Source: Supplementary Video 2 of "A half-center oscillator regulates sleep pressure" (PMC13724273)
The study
The authors record and manipulate the activity of dFBNs, sleep-control neurons that project to the dorsal fan-shaped body of the adult fly brain, to learn how these neurons behave when left undisturbed and how their activity relates to sleep and sleep loss.

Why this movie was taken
It is part of the basic description of spontaneous dFBN activity. dFBNs express the calcium sensor GCaMP6f (R23E10-GAL4 driver; brighter when calcium rises). Living, head-fixed adult females are imaged by two-photon microscopy through a window in the head. Dendrite signals mix many cells, so here the cell bodies (somata) are filmed; the paper recorded 3-12 somata at once in one hemisphere. Single grayscale panel, thresholded for display, so dim signal may appear black. Acquired at 14.56 Hz for 96 s; only about a third of the file's 1400 frames are distinct. No clock or scale bar; the sleep history of this fly is not stated.

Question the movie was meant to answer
How does calcium in individual dFBN cell bodies change over time, and how do the cells compare with one another?

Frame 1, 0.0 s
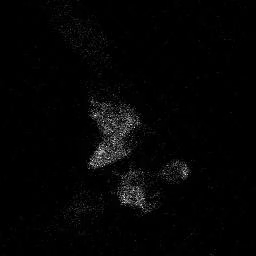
These are dFBNs, a few dozen sleep-control neurons per fly, seen here as cell bodies in one hemisphere. In flies, the soma sits in the outer rind of the brain, off the main signal path: a single neurite connects it to dendrites that gather input and to an axon that ends in the dorsal fan-shaped body. Other work shows that dFBN activity can promote sleep and that potassium channels help set their excitability, which rises with sleep need. When such a neuron fires, voltage-gated channels admit calcium, which GCaMP6f reports. Somatic calcium probably follows bursts or sustained depolarization better than single spikes, because pumps and buffers clear it slowly. The movie asks whether neighbouring cells rise and fall together, take turns or act independently, which pooled dendritic signals would hide.

At this moment, GCaMP6f is moderately bright in a mass of closely packed somata whose borders I cannot resolve, in a smaller group beside it, and in one separate rounded soma that is brightest along one edge. Signals farther out are barely detectable. These differences could reflect calcium, but also sensor expression or depth of focus, and thresholding may hide quiet cells. One frame therefore gives a starting level, not evidence of which neurons are active.

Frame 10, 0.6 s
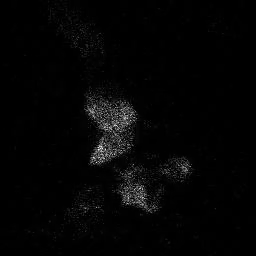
One dFBN, in the upper part of the packed mass, is probably starting to take up calcium. Its GCaMP6f climbs from about 0.4 s and stands roughly a quarter to a third above its starting level by 0.6 s, while the lower part of the mass, the smaller group and the separate soma hold steady. GCaMP6f can report a strong burst within a few hundred milliseconds, so this fits the first spikes of a burst admitting calcium faster than pumps remove it. The rise is only just begun, and a real burst should keep climbing.

The packed mass now looks like two territories, an upper and a lower one meeting at a narrow waist. The border shows partly because the upper cell is brightening against its neighbour. The tissue also shifts slightly, but movement alone should not brighten one territory and leave the one touching it unchanged.

Steady signal in the other somata does not prove silence: sparse spikes could go undetected, and a constant firing rate can balance calcium entry against removal.

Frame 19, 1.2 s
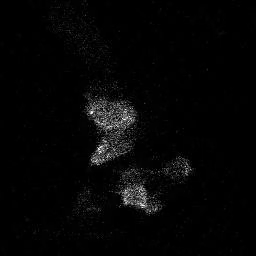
Two dFBNs raise their calcium one after the other. The upper cell of the packed mass completes its rise at about 1.0 s, roughly 65% above its starting level, and its small side lobe brightens with the rest, as expected if both belong to one soma. A rise over about half a second fits calcium entering during a burst of spikes.

In the smaller group, the compact soma then jumps by nearly half between 1.0 and 1.2 s, and the dim process-like tail attached to it brightens too. The step is far larger than its flicker between frames and comes without a matching change in the separate soma or the lower territory, so the start of a second burst is more likely than a focus shift. One frame at the new level is still thin evidence, and it should stay bright or climb.

The lower territory keeps its level, with a brighter wedge and a dimmer flank, which may be two overlapping cells with different resting calcium or sensor content. The two active cells are not adjacent and start about half a second apart, so they are probably not driven by one shared brief input.

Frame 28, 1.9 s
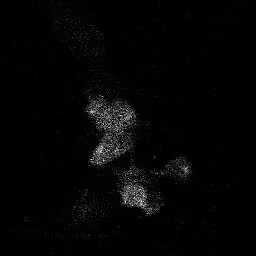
The compact soma reaches the peak of a calcium transient at about 1.4 s, some 60% above its level at 1.0 s, and is still clearly raised at 1.9 s. It jumped, peaked and now declines over several frames, which is what a short burst should do as firing slows and pumps and sensor unbinding take over. Its tail stays bright with it, so the tail probably belongs to the same neuron. The upper cell of the packed mass meanwhile loses calcium, falling by about a fifth since 1.2 s. One neuron is therefore clearing calcium while another is near its maximum, so these two dFBNs do not share one rhythm here.

A notch sets off a small lobe from the larger part of the upper territory. The lobe dims along with the rest, so it may be part of the same soma rather than a second cell. The separate soma keeps its steady level and its bright edge, which may be cytoplasm beside the nucleus, since GCaMP6f is largely excluded from nuclei. A faint strand between it and the smaller group could be its neurite. The lower territory's wedge and flank do not change.

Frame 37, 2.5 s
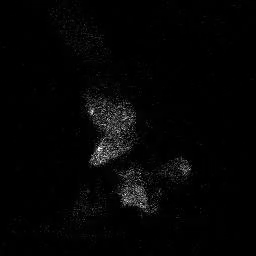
Two dFBNs are clearing calcium after their bursts. The compact soma falls by roughly another sixth between 1.9 and 2.5 s, and the upper cell of the packed mass returns to about its starting level. The lower wedge, its flank and the separate soma keep their brightness, so a general focus shift is unlikely. The compact soma has lost more than half of its rise within about a second of its peak, as expected when firing slows, pumps remove calcium and the sensor releases it.

The upper cell has gone up and come back down within about two seconds, so its burst was short. As it dims to match the neighbour below, the waist between them fades. The contrast there therefore depends partly on the calcium difference between two cells, not only on a membrane border.

Small bright spots at the edges of the upper and lower territories persist through the fall. They are more like dense or overlapping sensor-filled cytoplasm than brief local calcium entry. The strand toward the separate soma has become diffuse, so calling it a neurite remains a guess.

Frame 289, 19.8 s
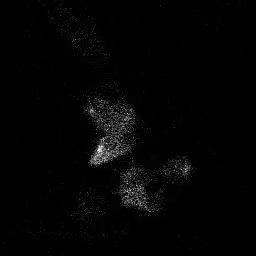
The dFBN in the lower wedge fires the strongest burst so far. Its GCaMP6f nearly doubles between about 13.6 and 14.2 s, loses half of that rise in a little under a second, then lingers. At 17 to 18 s it is still about 15% above its earlier level, and by 19.8 s only slightly above it. The signal fills the wedge and stops at its borders, so calcium entry explains it better than movement. The fast fall probably reflects the end of dense firing, while the slow tail could be continued sparse firing or slow clearance. The dim flank beside it barely rises, no more than overlap would give, so wedge and flank are probably two cells.

The upper cell behaves differently. It rises and falls repeatedly, most strongly near 3.3 and 13.4 s, by roughly 55 and 70%, with smaller rises near 7, 9 and 10.5 s, then is quiet to 19.8 s. Its 13.4 s peak is already fading as the wedge surges, so the two neighbours are active within a second of each other but do not rise together.

The compact soma settles to a lower level and shows only weak bumps. A dim soma at the edge of the group brightens slightly near 4.5 s, a tentative event. The separate soma stays steady.

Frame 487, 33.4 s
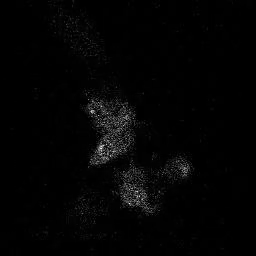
The upper dFBN now bursts repeatedly at a fairly regular pace. Its calcium peaks near 20.7, 25.1, 27.2, 29.7 and 31.7 s, with a weak rise near 23 s, so peaks come about every two to two and a half seconds. Each main one rises by 30 to 50% in roughly half a second and decays over one to two seconds; the last peaks about 31.7 s and is gone by 33.2 s. The whole territory, side lobe included, brightens together each time, which fits one large soma firing in bursts and clearing calcium between them. The rises do not appear in the touching cells, so movement is a poor explanation. A repeated cycle could come from the cell's own slow channels or from alternating synaptic input.

The wedge loses calcium slowly through the whole interval and ends about a fifth below its level before the 14 s burst. Firing may have dropped below its earlier rate, or the cell may have drifted partly out of focus. Bleaching alone would not pick out this cell, since the compact soma and the upper part of the smaller group hold their levels.

The separate soma brightens slightly near 20.4 s as the tissue shifts, so movement may explain that. The compact soma shows no strong transient.

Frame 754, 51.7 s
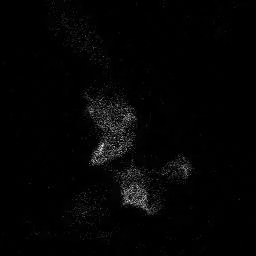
A third dFBN in the packed mass joins in. The dim flank between the upper cell and the wedge brightens by about 75% between 36.1 and 36.5 s, loses half of that within a second, then stays raised until about 45 s before slipping back by 51 s. A sharp rise with a long tail suggests a dense burst followed by sparse firing or slow clearance. The wedge changes little, so the flank is a separate neuron. The compact soma follows with a weaker, two-step rise of up to about 40% between 37.5 and 39 s.

The upper cell keeps bursting, with peaks near 34.2, 36.5, 38.9, 42.7, 44.5, 46.8 and 49.2 s. Its pace is close to one burst every two to two and a half seconds, though one gap is nearly four. One of its peaks coincides with the flank's surge, but its other peaks come without one, so a single coincidence is weak evidence of coupling.

A dim soma at the edge of the group brightens near 43 and 48 s; the signal is faint, so I call these candidates only. The compact soma is brighter in the frame at 51.7 s, too briefly to judge. The separate soma shows no clear transient, only a slight rise near 42 s.

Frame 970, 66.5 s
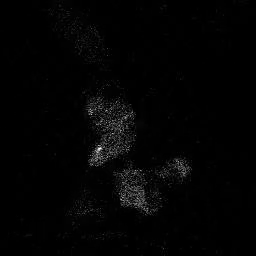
The upper dFBN bursts three more times, near 52.7, 55.6 and 58.3 s, then goes nearly quiet for about six seconds before a further burst near 64.9 s. That last one lifts its calcium by about half between 64.3 and 64.9 s and is mostly cleared by 65.9 s. A pause followed by a burst of normal shape suggests that the cell's drive is interrupted now and then, by inhibition or by its own potassium currents, rather than that the mechanism runs like a clock. The whole territory rises each time and the cells touching it do not, which favours firing over movement.

The resting level of the upper cell drifts down over this interval, and so does that of the flank. The two cells of the smaller group hold their levels, so bleaching alone would not account for it. Either background firing in these neurons declines, or they drift partly out of the optical section.

The separate soma brightens by about a fifth near 65.9 s, but the tissue shifts at the same time, so I would not call it a burst. The wedge keeps its bright edge and stays quiet. The compact soma shows no clear transient.

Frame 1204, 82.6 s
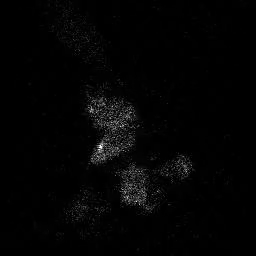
The compact soma fires twice while the upper dFBN first falls quiet and then resumes its cycle. The compact cell's calcium rises by about half near 67.0 s and by about 70% near 76.6 s. Each rise takes less than half a second and decays mostly within a second, without a long tail, as after a short burst. The tail attached to it brightens both times, so it probably belongs to this neuron. Other cells dim slightly with a tissue shift near 67 s, so the second event is the cleaner one.

The upper cell is at its lowest level between about 66 and 74 s, with only small rises. It then bursts near 74.4 s, almost doubling its low signal, and again near 77.1, 79.1 and 81.4 s. It falls clearly between the last two, so this is a run of separate bursts about two to three seconds apart, not one long plateau. By 82.6 s it is back at its trough. The compact cell fires once in the quiet stretch and once after the cycle resumes, so the two show no fixed relation.

The wedge and flank stay near steady levels. The separate soma dims by about a quarter around 67 to 69 s with the tissue shift, so that is probably focus rather than calcium.

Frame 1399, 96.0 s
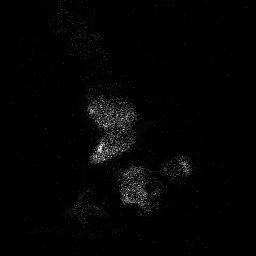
A fourth pattern appears in the smaller group: the dFBN just above the compact soma, dim until now, fires a strong burst. Its GCaMP6f rises about 2.7-fold between 83.2 and 83.4 s, loses half of that rise within a second, and stays raised until about 89 s before returning near its earlier level by 90 to 91 s. The signal fills this cell and stops at its borders, so calcium entry is far more likely than movement. The long tail resembles slow clearance or continued sparse firing. The compact soma below it gains a little at the same moment, probably through overlap.

The upper cell of the packed mass keeps cycling, with peaks near 83.7, 86.1, 88.0, 91.3 and 94.0 s and a shoulder at 90.2 s. The last two are among its largest, with the final one about 65% above its trough, and it has cleared most of that calcium by 96.0 s. The rise fills the whole territory, so the cell body as a whole takes up calcium. The waist to its neighbour sharpens when it is bright and fades as it dims.

The wedge and flank creep upward without a transient, and the separate soma stays steady. The strong burst in the smaller group coincides roughly with one peak of the upper cell, but most of that cell's peaks come alone.

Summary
DFBNs turn firing into somatic calcium signals: voltage-gated channels probably admit calcium, GCaMP6f reports it, and pumps clear it. About seven somata can be followed here, and they behave differently. The upper cell of the packed mass bursts throughout, with about 30 peaks in 96 s. They come typically every 2 to 3 s (median 2.5 s, near 0.4 Hz), most raising its signal by 30 to 70%, with weaker or missing bursts around 59 to 64 s and 66 to 74 s. The others fire rarely. The wedge nearly doubles its signal at 14 s, the flank rises about 75% at 36.5 s, and the cell above the compact soma rises about 2.7-fold at 83.4 s. The compact soma has transients near 1.4, 38, 67 and 76.6 s, the one at 38 s weakest. A dim soma at the edge gives faint candidates, and the separate soma gives none that movement could not explain. Each strong rise fills one cell and stops at its borders, which favours calcium over displacement.

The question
Calcium in individual dFBNs changes as brief transients, rising within about half a second and falling by half in roughly a second, on slowly shifting baselines. The cells do not change together. One is nearly rhythmic, at least four others burst singly or sporadically, and their onsets take no consistent place in the rhythmic cell's cycle. A few coincidences occur, but there are too few events to show or exclude weak coupling. The upper territory rises as a unit, its lobe in step with the rest, so it is probably one soma, although two tightly synchronized cells would look alike. Brain movement, overlapping borders and unequal sensor content remain, and this plane covers only part of the 23 to 30 neurons that the driver labels per brain [PMC12135941]. The other hemisphere and any link to sleep cannot be judged.

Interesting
First, one cell cycles while its neighbours do not. Its rhythm could be intrinsic, from slow potassium or calcium channels, or come from a circuit of mutual inhibition. Many dFBNs make glutamate, reported to inhibit other dFBNs [PMC12135941]. Confidence in the rhythm is high, in its cause low. Patch recording with synaptic transmission blocked, and imaging both hemispheres' somata together, would separate these.

Second, the wedge, the flank and the cell above the compact soma keep calcium raised for about six to ten seconds after their sharp peak, while the compact soma and the upper cell do not. The tail may be continued sparse firing or slow release from internal stores. I am confident of the tail, not of its cause. Simultaneous voltage and calcium recording would decide.

Third, the wedge, flank and upper cell sink to low levels by about 66 to 74 s, and all three then recover partly or fully, while the smaller group's cells hold steady. That argues against uniform bleaching and could reflect changing background firing, but focus drift is as likely. Volumetric imaging with a calcium-independent red marker would test it.

